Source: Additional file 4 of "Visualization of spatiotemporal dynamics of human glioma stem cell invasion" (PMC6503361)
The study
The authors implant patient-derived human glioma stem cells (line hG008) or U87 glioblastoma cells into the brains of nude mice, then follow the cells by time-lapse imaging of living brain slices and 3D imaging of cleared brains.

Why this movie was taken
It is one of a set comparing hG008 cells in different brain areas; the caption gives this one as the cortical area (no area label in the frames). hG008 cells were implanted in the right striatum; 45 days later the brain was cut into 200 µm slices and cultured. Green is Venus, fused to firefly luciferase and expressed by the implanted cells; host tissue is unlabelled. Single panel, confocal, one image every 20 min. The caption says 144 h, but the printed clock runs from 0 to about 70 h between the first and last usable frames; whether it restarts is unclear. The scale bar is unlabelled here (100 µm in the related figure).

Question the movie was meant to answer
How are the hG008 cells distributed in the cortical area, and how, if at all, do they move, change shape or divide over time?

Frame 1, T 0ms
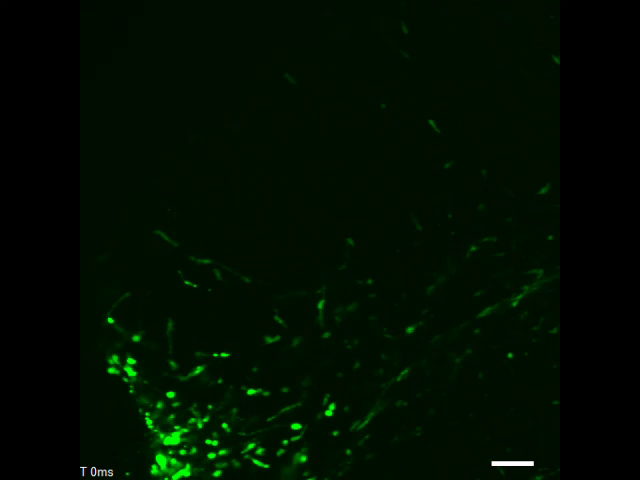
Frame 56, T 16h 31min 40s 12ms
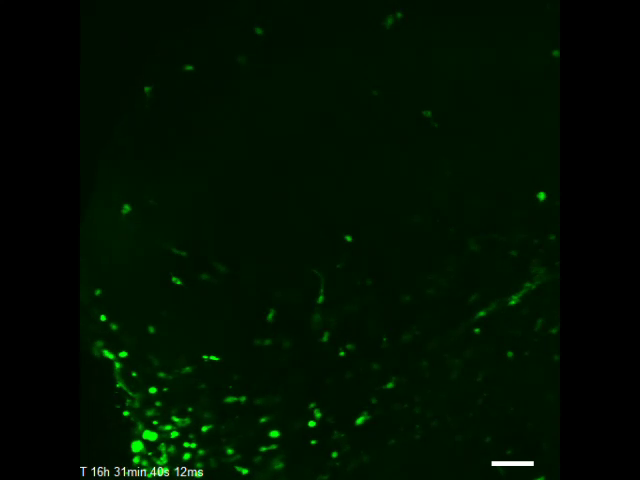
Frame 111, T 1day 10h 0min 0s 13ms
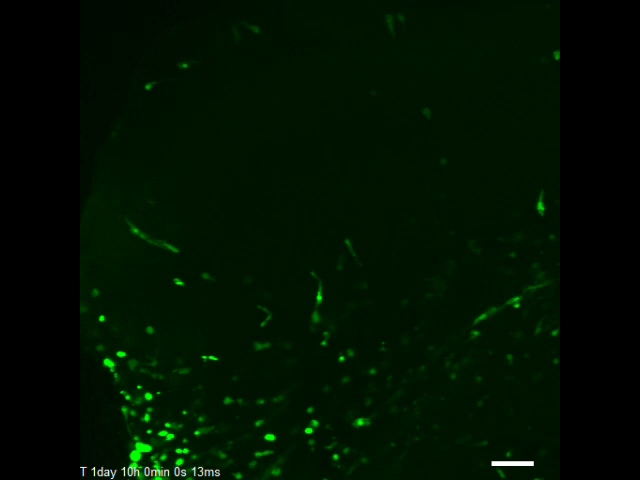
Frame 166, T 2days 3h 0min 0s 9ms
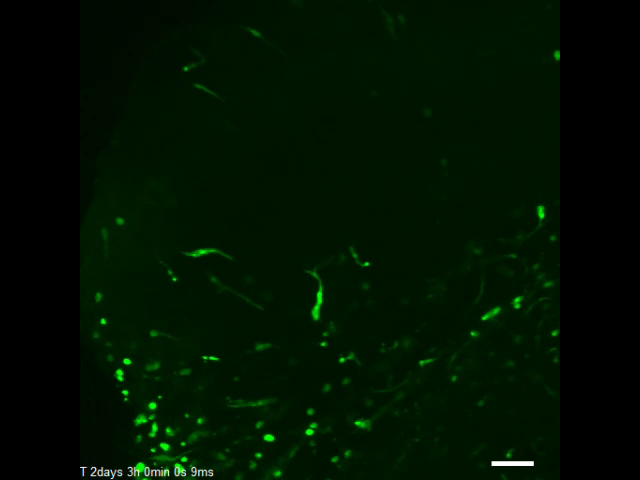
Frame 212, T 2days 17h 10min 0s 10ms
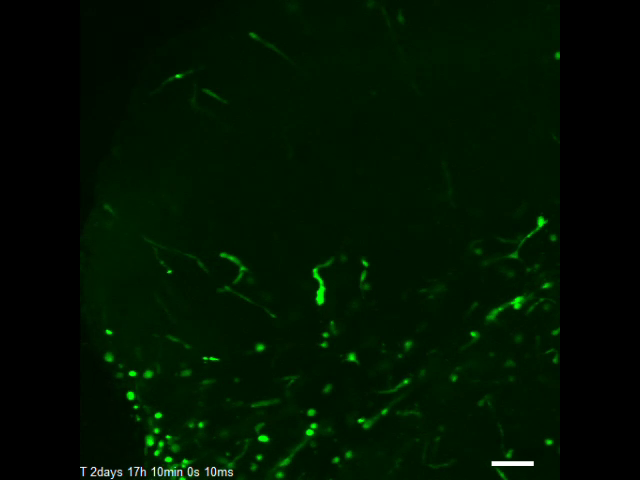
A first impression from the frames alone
Sparse-cortex cells seem to share an axis across the flank, though not a direction. Seen: in many frames (1, 88-113, 163, and most clearly 288-338) the isolated spindles lie roughly parallel to one another and run across the oblique flank band. Cells move both ways on this axis: some glide inward, others outward. My notes stressed varied directions and no common heading, but a shared axis with two-way travel fits the same data. Known: cortex has radially arranged axons, dendrites and penetrating vessels that run roughly across the underlying white matter. Inference: the tissue may set the line of travel while each cell chooses its sense, so the population spreads diffusively along radial cortical scaffolds. Exceptions are the upright central cell, a few crosswise cells at the margin, and more mixed orientations late on.

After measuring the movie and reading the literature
Glioma cells share a slanted line in cortex
In one mouse brain slice, most of the human glioma stem cells scattered in cortex lie, and move both ways, along one slanted line running roughly between the brain surface and the deep white matter, which the paper's horizontal/vertical measurement could not show.

What guides these cells cannot be tested here: host tissue is unlabelled and there is one cortical slice. What can be tested is whether scattered cells share a line of travel, and mostly they do.

Human glioma stem cells have thinly colonised cortex beyond an oblique white-matter flank. Counting each cell once after merging track fragments, 14 of 17 in the first clip and 27 of 32 in the second lie within 45 degrees of the axis set by the others. Some cells may appear in both clips. Flank cells lie near 143 degrees, roughly across it. Single frames support alignment in 10 of 11 samples between 163 and 376. They do not at 290, in frames 1-140, where the reader cited 1 and 88-113, or after 388, when orientations mix.

Movement follows the line. Each cell's largest drift-corrected move falls near it in 13 of 16 and 17 of 22 cells, and mean-square spread is two to three times larger along than across. In striatum the same pipeline finds none of this: 11 of 30 and 18 of 33 moves, no excess spread. The callosum movie gives its expected axis. Both senses occur, 5 against 8, and 7 against 6 up to frame 376, but the whole second clip is 4 inward against 13 outward, so equal travel is not claimed. Net drift along the line is close to zero and spread grows roughly linearly, which fits, without proving, the reader's diffusive picture.

The axis is close to the normal of the visible slice edge, as radial cortical guidance predicts. A fan-like change across the field was only hinted at. Division contributes: Fig 3B, made from this field, shows sisters separating along the line. Distant cells are parallel beforehand, though lineage was not traced. No other movie supplies a second cortical case, and the SVZ movie loses its early perpendicular look by frame 30.

The paper shows these cells but not the axis. Fig 3A finds X and Y equal in cortex; a line near 40 degrees gives that result, and this movie does so despite 33 um along against 14 um across. Which slices fed Fig 3A is not stated. 

The nearest study opened shows U251 cells following vessels in grey matter. An intravital study found no clear cortical direction, a warning against generalising. What is left as new is a shared, near-radial, two-way line in one slice. Labelled vessels and axons in several animals, with angles measured from the pia, would decide it.

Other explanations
1. Lineage (about 13% as main cause; likely contributory): sisters separate end to end after division, giving a shared line and opposite senses. For: Fig 3B marks such divisions in this very field. Against: distant cells are parallel before those divisions (frame 213 R 0.79, frame 262 R 0.65). Lineages were not traced, so unrelated cells are not proven.

2. Tissue strain, drift or slice edge (about 8%). For: the margin deforms and only about 75% of compact objects fit the rigid drift model. Against: the axis survives drift correction, both senses occur, and flank cells in the same frames have another axis.

3. Segmentation jitter along a cell's own length (about 4% as full cause). It makes the own-axis step counts partly circular. It cannot make separate cells parallel; striatum shows no excess.

4. Chance or local patchiness in one slice (about 10%). Against: merged-cell p 0.006 and 0.0001; nearest-14-cell groups in striatum have R 0.18-0.25 median, 95% 0.31-0.63. The upper end of that range overlaps some cortical values.

5. Vessels versus neurites as guide: cannot be separated.

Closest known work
Nearest opened: PMC6818150 (selected passages): U251 cells in mouse slices; migration angle follows local vessels in grey and white matter, not tracts. Same: guidance by local structure in grey matter. Left as new here: many separate cells sharing one near-radial line in cortex, with two-way travel, in a patient-derived line; no vessels labelled here.

PMC11387418 (opened, selected passages): over 60% of callosal cells within 30 deg of fibres; cortical polarity 'showed no clearly structured direction'. This goes against generalising from the present slice. Possibly an en-face view hides a radial axis (inference, untested).

PMC6503361 (source, opened): shows the frames in Fig 3B; no cortical axis.

Abstract only: PMC10776844 (eight human GBM lines; routes along white matter and vessels); PMC4924994 (perivascular GSC invasion, ephrin-B2).

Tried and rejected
Radial fan: axis versus x not significant (p 0.24, 0.14); versus y rho -0.48 in clip 2 only, on non-independent tracks. Circle fit to slice edge unstable (radius 235 vs 92 px), so local tangents only. Own-axis step counts set aside as partly circular. Unmerged-track p values set aside as inflated by fragments; replaced by a check. SVZ repeat failed beyond frame 10. 'Equal' senses narrowed to 'both', because clip 2 as a whole is 4/13. One script failed on syntax. Nine or fewer searches returned no radial cortical axis for glioma cells; absence is limited to open-access titles and abstracts.

